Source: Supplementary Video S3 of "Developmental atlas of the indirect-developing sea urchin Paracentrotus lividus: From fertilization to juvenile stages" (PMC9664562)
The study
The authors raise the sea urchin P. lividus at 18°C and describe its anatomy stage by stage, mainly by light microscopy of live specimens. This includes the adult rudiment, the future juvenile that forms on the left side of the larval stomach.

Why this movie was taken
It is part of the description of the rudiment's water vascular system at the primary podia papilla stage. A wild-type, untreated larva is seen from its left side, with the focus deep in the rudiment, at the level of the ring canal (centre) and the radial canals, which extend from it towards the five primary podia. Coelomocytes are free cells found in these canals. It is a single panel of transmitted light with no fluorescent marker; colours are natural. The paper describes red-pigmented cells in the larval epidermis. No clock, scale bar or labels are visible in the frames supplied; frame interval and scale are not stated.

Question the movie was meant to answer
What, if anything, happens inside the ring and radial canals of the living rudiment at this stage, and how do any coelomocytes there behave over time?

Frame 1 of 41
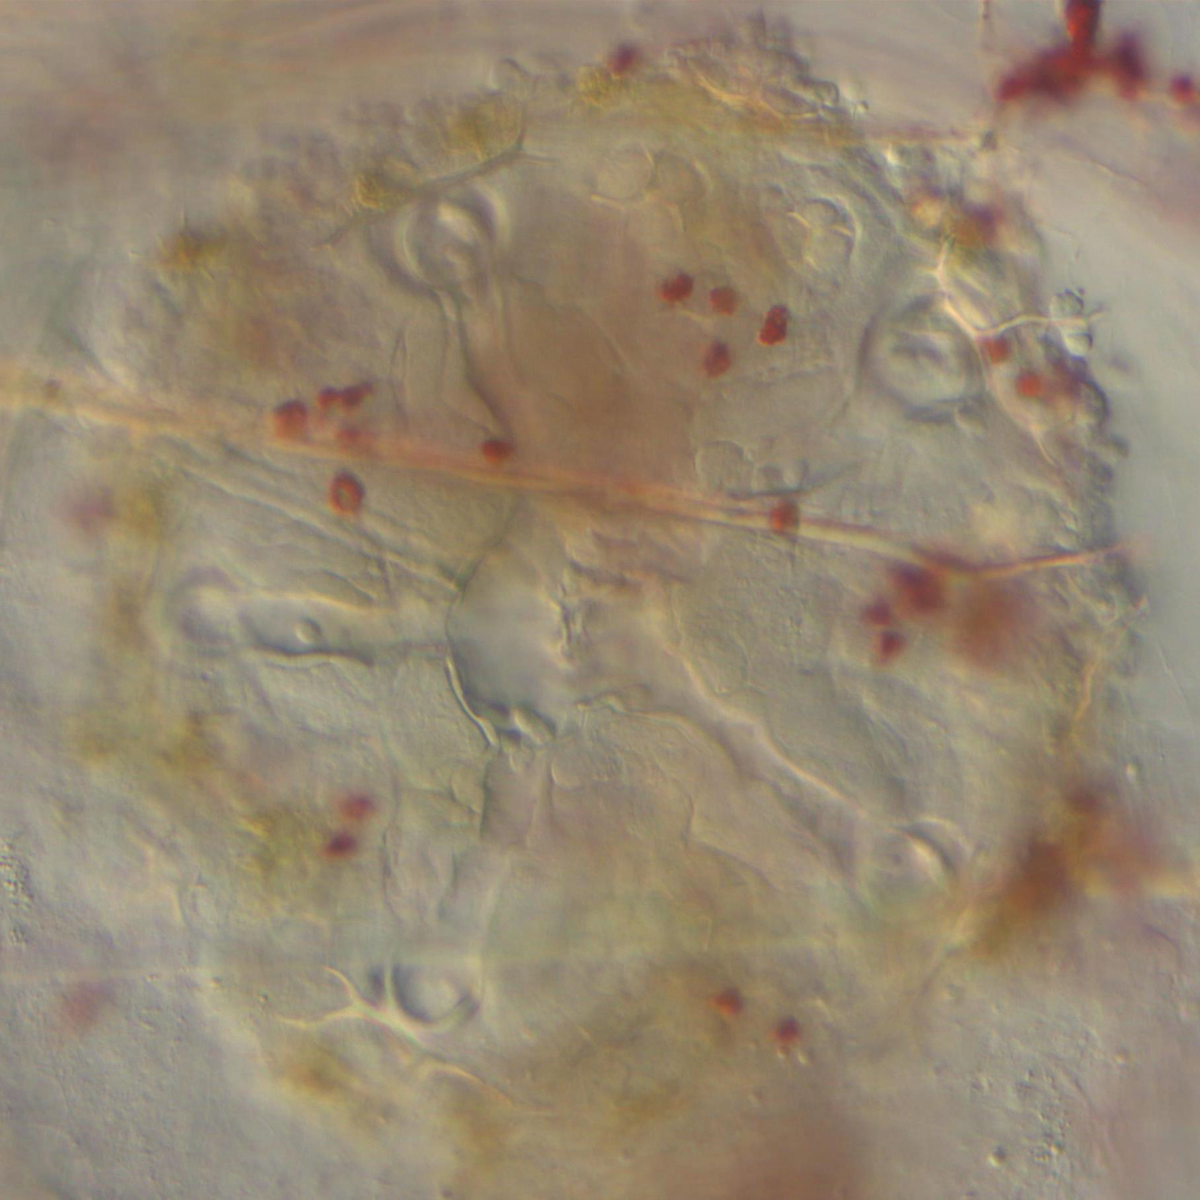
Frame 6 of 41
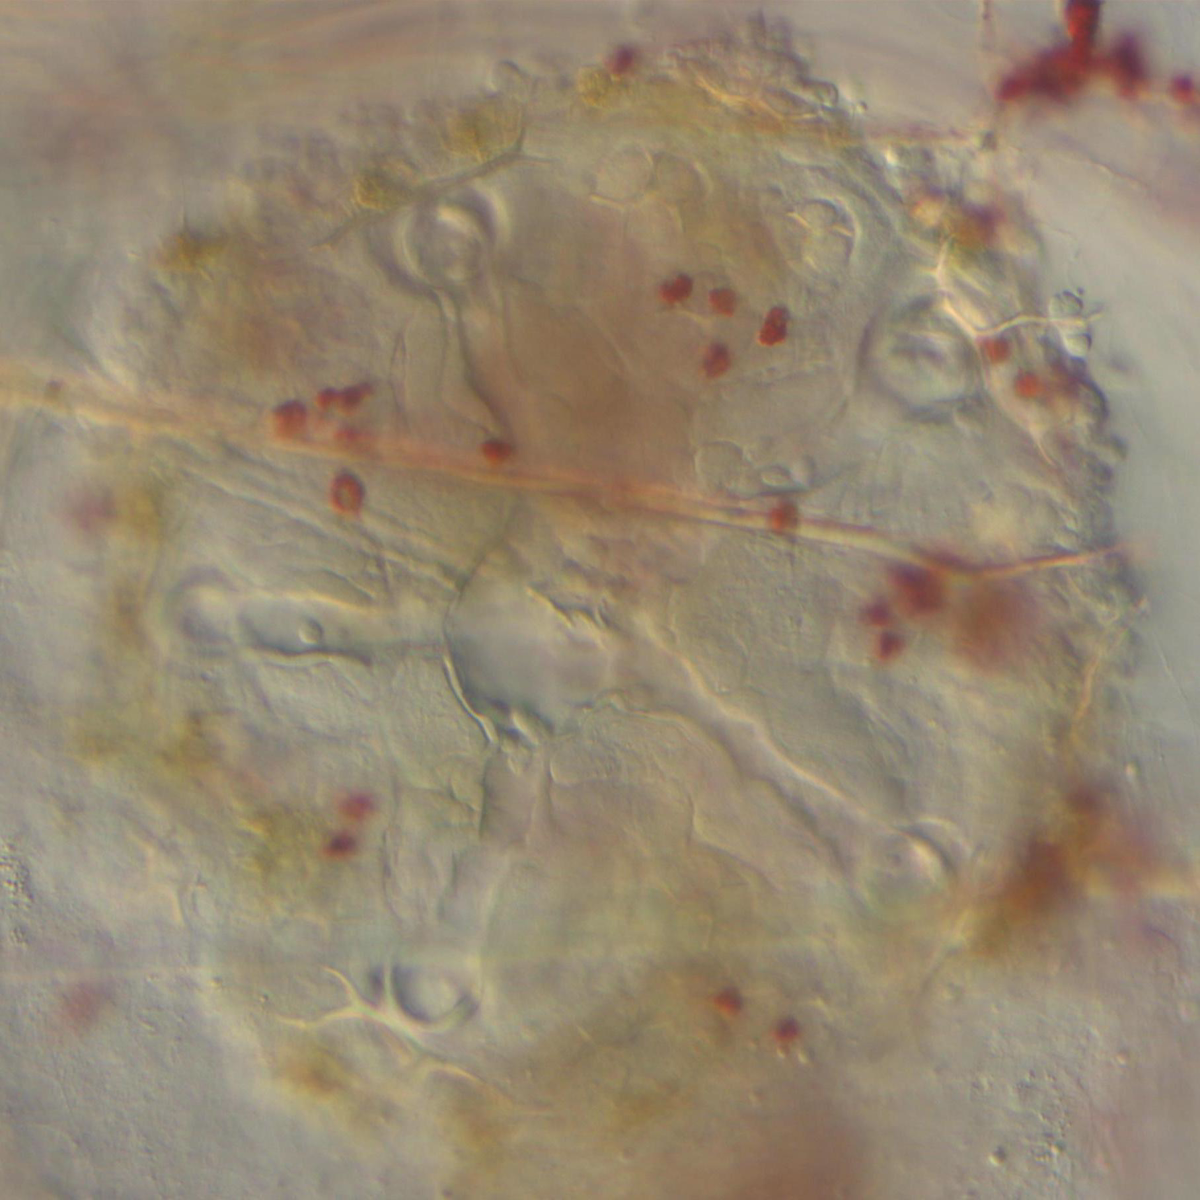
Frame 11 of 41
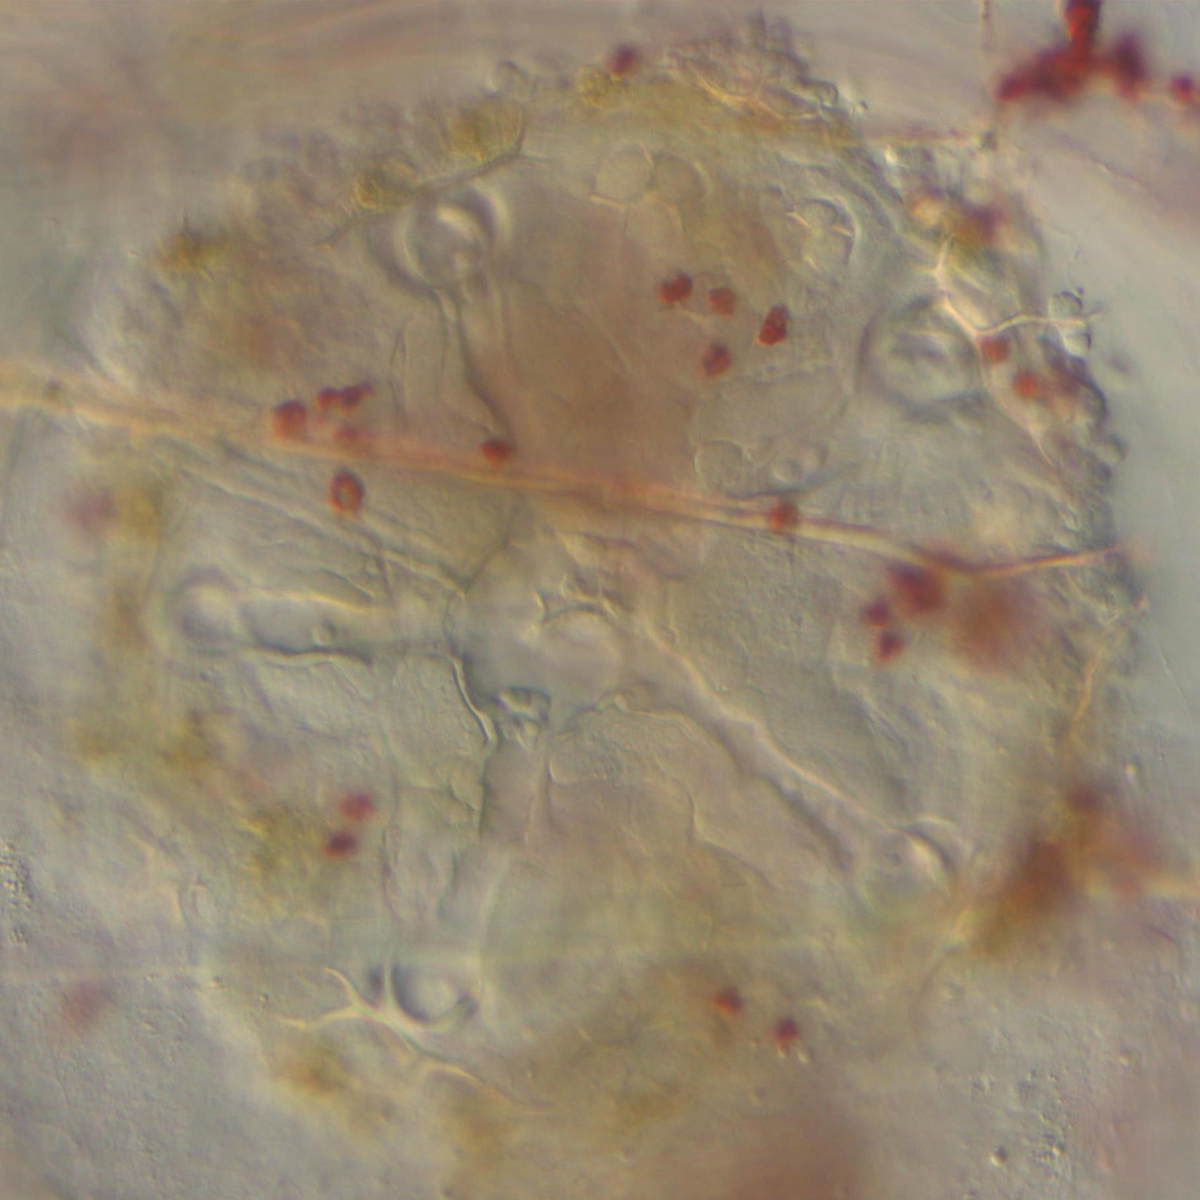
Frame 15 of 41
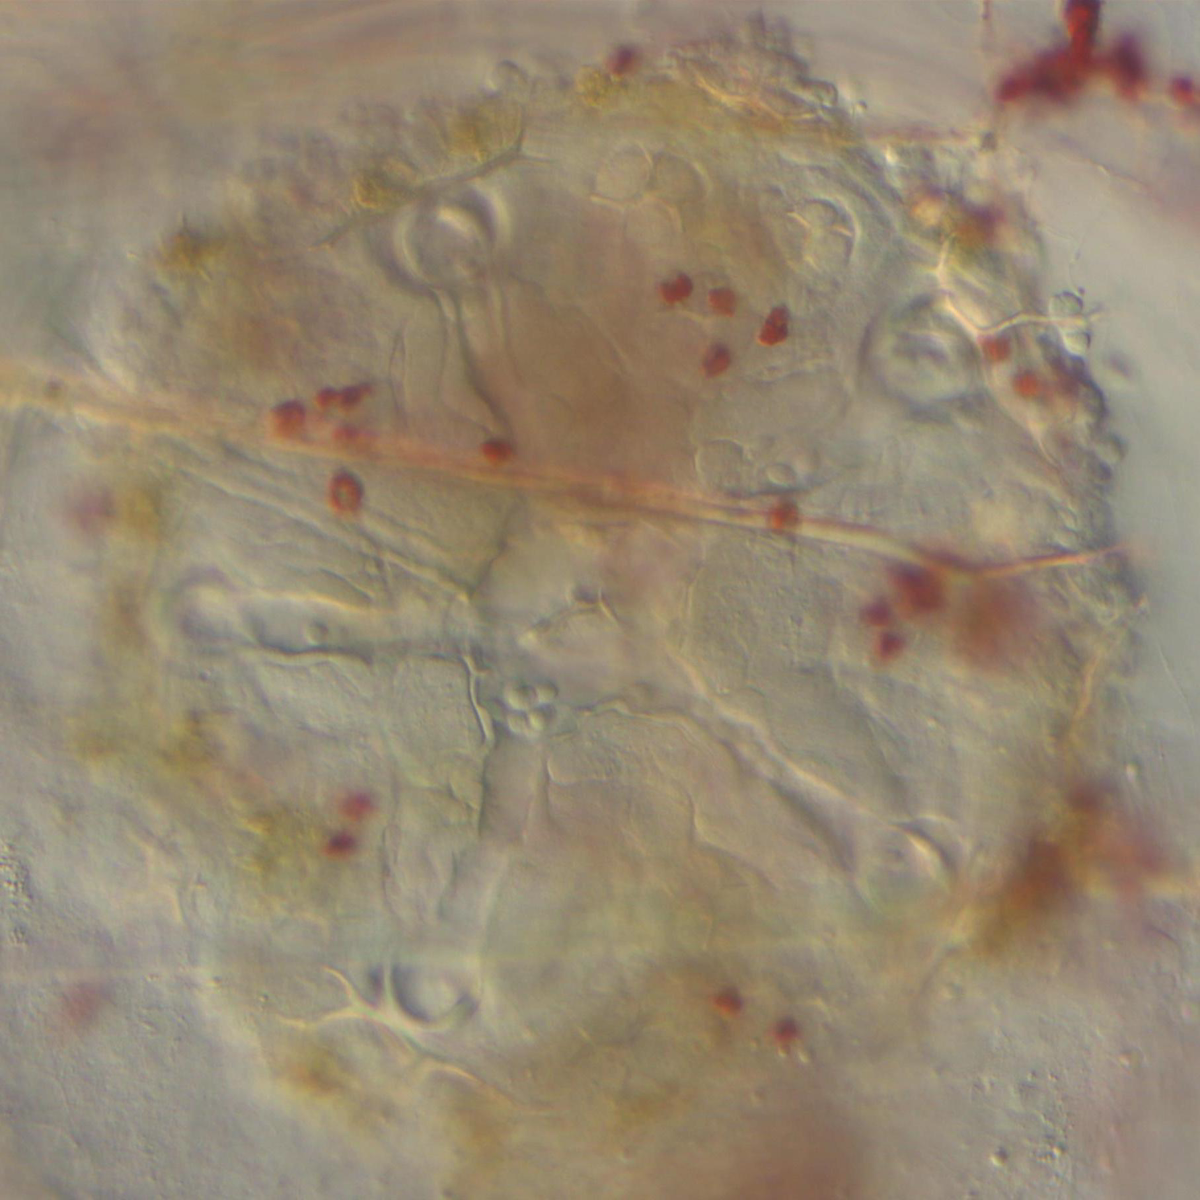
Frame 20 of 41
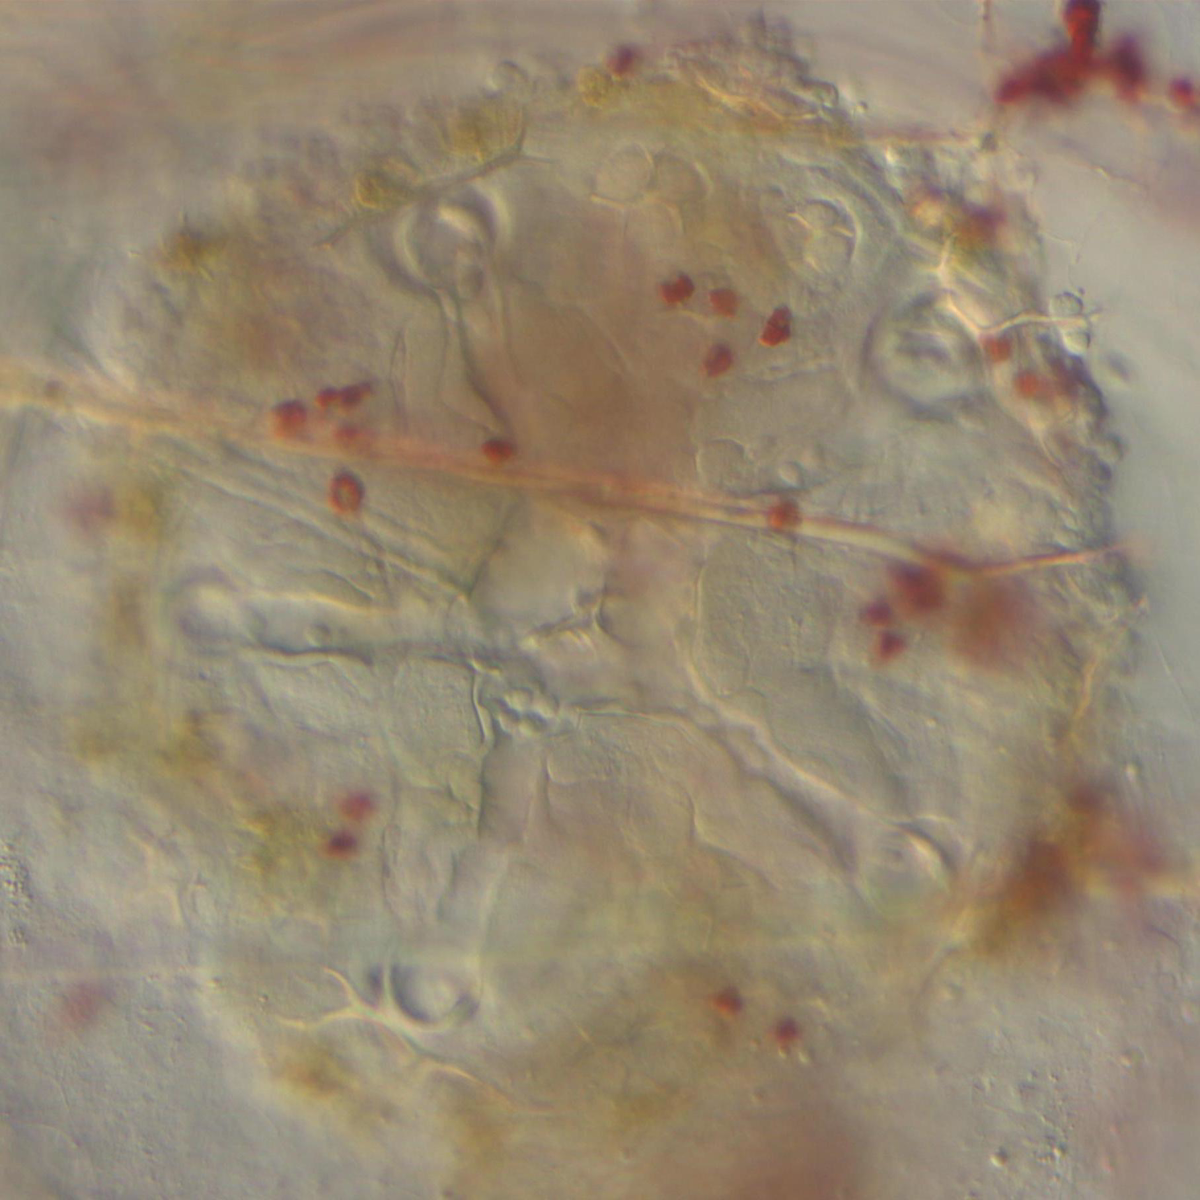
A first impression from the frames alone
Coelomocyte files shuttle back and forth, and the two canals do not reverse together. Frames: evenly spaced rounded bodies move podium-ward until about frame 8, ring-ward to about 16, podium-ward to about 27, then ring-ward into the ring. Bodies in the upper podium's canal turn at other times (around frame 21). Established: water vascular fluid can be moved by podial muscle and by lining cilia. Inference: each podium-canal unit may exchange fluid with the ring independently before the juvenile is functional, rather than sharing one pump. The source podium shifts only slightly and only late, so the drive is unexplained.

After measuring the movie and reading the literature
Sea urchin canals reverse flow partly out of step
In one sea urchin larva, loose cells in the future juvenile's water canals slosh back and forth; two clearly tracked canals usually moved the same way but opposed each other in 6 of 19 comparable steps.

What drives these movements was not tested, and everything below rests on one larva and about two cycles at an unknown frame rate.

The water system of the sea urchin rudiment is a ring with five blind spokes, each ending in a primary podium. Free coelomocytes show where its fluid goes. The first reader saw them shuttle and thought two spokes reversed at different times. Both points hold in the pixels.

In canal A (lower right) bodies drift podium-ward to frame 8, creep back, then rush ring-ward at 13-17. They turn at 18-19, go podium-ward to 27 and return. In canal D (upper) they turn near 9, 14 and 21, then go ring-ward with pauses until 38. Two halves of D agree (r = 0.90), so bodies move as a group; static structures move about 1 px per step at most. A and D oppose in 6 of 19 comparable steps (frames 15-17, 22-24) and agree in 13. A, C, D and possibly E share the turn at 8-11. This is partial synchrony.

The source paper offers a drive: the left axocoel pumps water in, coelomocytes are carried by the flow and podia are injected with water. Video S2 shows about three axocoel pulses in 54 frames. Each podium has its own muscle sleeve at this stage, while ring and radial-canal muscle is reported later. I favour a shared pulse modified by each podium. A single pump acting through unequal, elastic spokes is nearly as good, because A and D make the same sequence of moves with shifting offsets.

Some measurements go against local podial control or simple ring pumping. Podium outlines in this plane hardly change, though the tips are out of view. The ring's left wall moves 16-18 px inward and back, but the ring narrows while A's cells enter it and widens while A flows outward. One cell in canal C does not follow the flow. My test of podial independence in S4 failed its control.

Shuttling is the source paper's own finding. The partial mismatch is not in the text, legends or figures I viewed (Figs. 12 and 13, DataSheet1). The opened papers show that podia share the rudiment's fluid space and that adult tube feet fill at different times; none compares canals in a rudiment. Local control of tube feet is ordinary in adults, so this is a modest, testable extension.

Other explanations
1. One pump only, with canals differing through delay, resistance or compliance (about 0.33). For: same order of turns in A (8, 19, 27) and D (9, 14, 21); shared turn at 8-11; joint ring-ward flow at 28-34. Against: the offset is not constant (about +1, -5, -6 frames). Not excluded.

2. Fully independent podium-ring units, the first reader's reading (about 0.1). For: 6 of 19 opposed steps. Against: 13 of 19 agree and the first turn is shared. Two cycles cannot separate this from chance agreement.

3. Recirculating ciliary flow within a canal (about 0.04). For: the mid-canal C cell barely moves. Against: bodies in A and D all go one way, then all reverse; no opposed streams seen.

4. Crawling cells (about 0.01). Against: group steps of tens of px per frame with joint reversal. The slow branched bodies in the ring may be adherent cells and are a separate matter.

5. Drift, focus change or squeezing of the mounted larva as the whole cause (about 0.02). Against: static structures move about 1 px or less per step, except for the jolts. Squeezing could still contribute to ring deformation.

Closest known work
Nearest: PMC9664562 (source, opened): same movie, same shuttling, drive proposed. Left as new: only that A and D oppose in 6 of 19 steps after a shared turn, in one larva.

PMC12113024 (opened in passages): in adult sea urchins, fluorescein injected in the body cavity appears in three tube feet first and all of them later. Same: uneven filling in time. Differs: adults, dye, no reversing flow, no canals imaged.

PMC4250057 (opened in passages): dextran in the S. purpuratus rudiment hydrocoel enters primary podia lumens. Same: one fluid space. Differs: no oscillation or tracked cells.

PMC6972954 (opened in passages): primary podia motility around metamorphosis in Hemicentrotus, not coordinated with larval ciliary structures. Differs: no canal fluid.

PMC4055376 (opened, keyword search): nothing found on circulation.

Established knowledge: adult tube feet are worked locally, each with its own ampulla and valve.

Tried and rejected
I first argued that D completes an extra reversal pair; its turns (9, 14, 21) and A's (8, 19, 27) show the same order, so that argument is withdrawn and the single-pump rival raised. Texture centroid in canal A was noisy at frames 7-10 and after 36. The first correlation for A was capped at 22 px and gave a wrong sign at frame 15; redone with a 60 px range. A-C (5 of 16 opposed) and D-C (11 of 26 opposed) counts are not used, because C's correlation mixes the still cell with the moving feature. Brightest-edge tracking of the ring wall jumped; replaced by profile correlation. Podium tracking in S4 failed its control, the supposedly static cell drifting 110 px, so S4 gives no measure of podial independence. Not run: ring volume balance (one plane only) and a fixed-lag fit. Eight searches of open titles and abstracts found no canal-by-canal flow in a rudiment; older monographs are not covered.

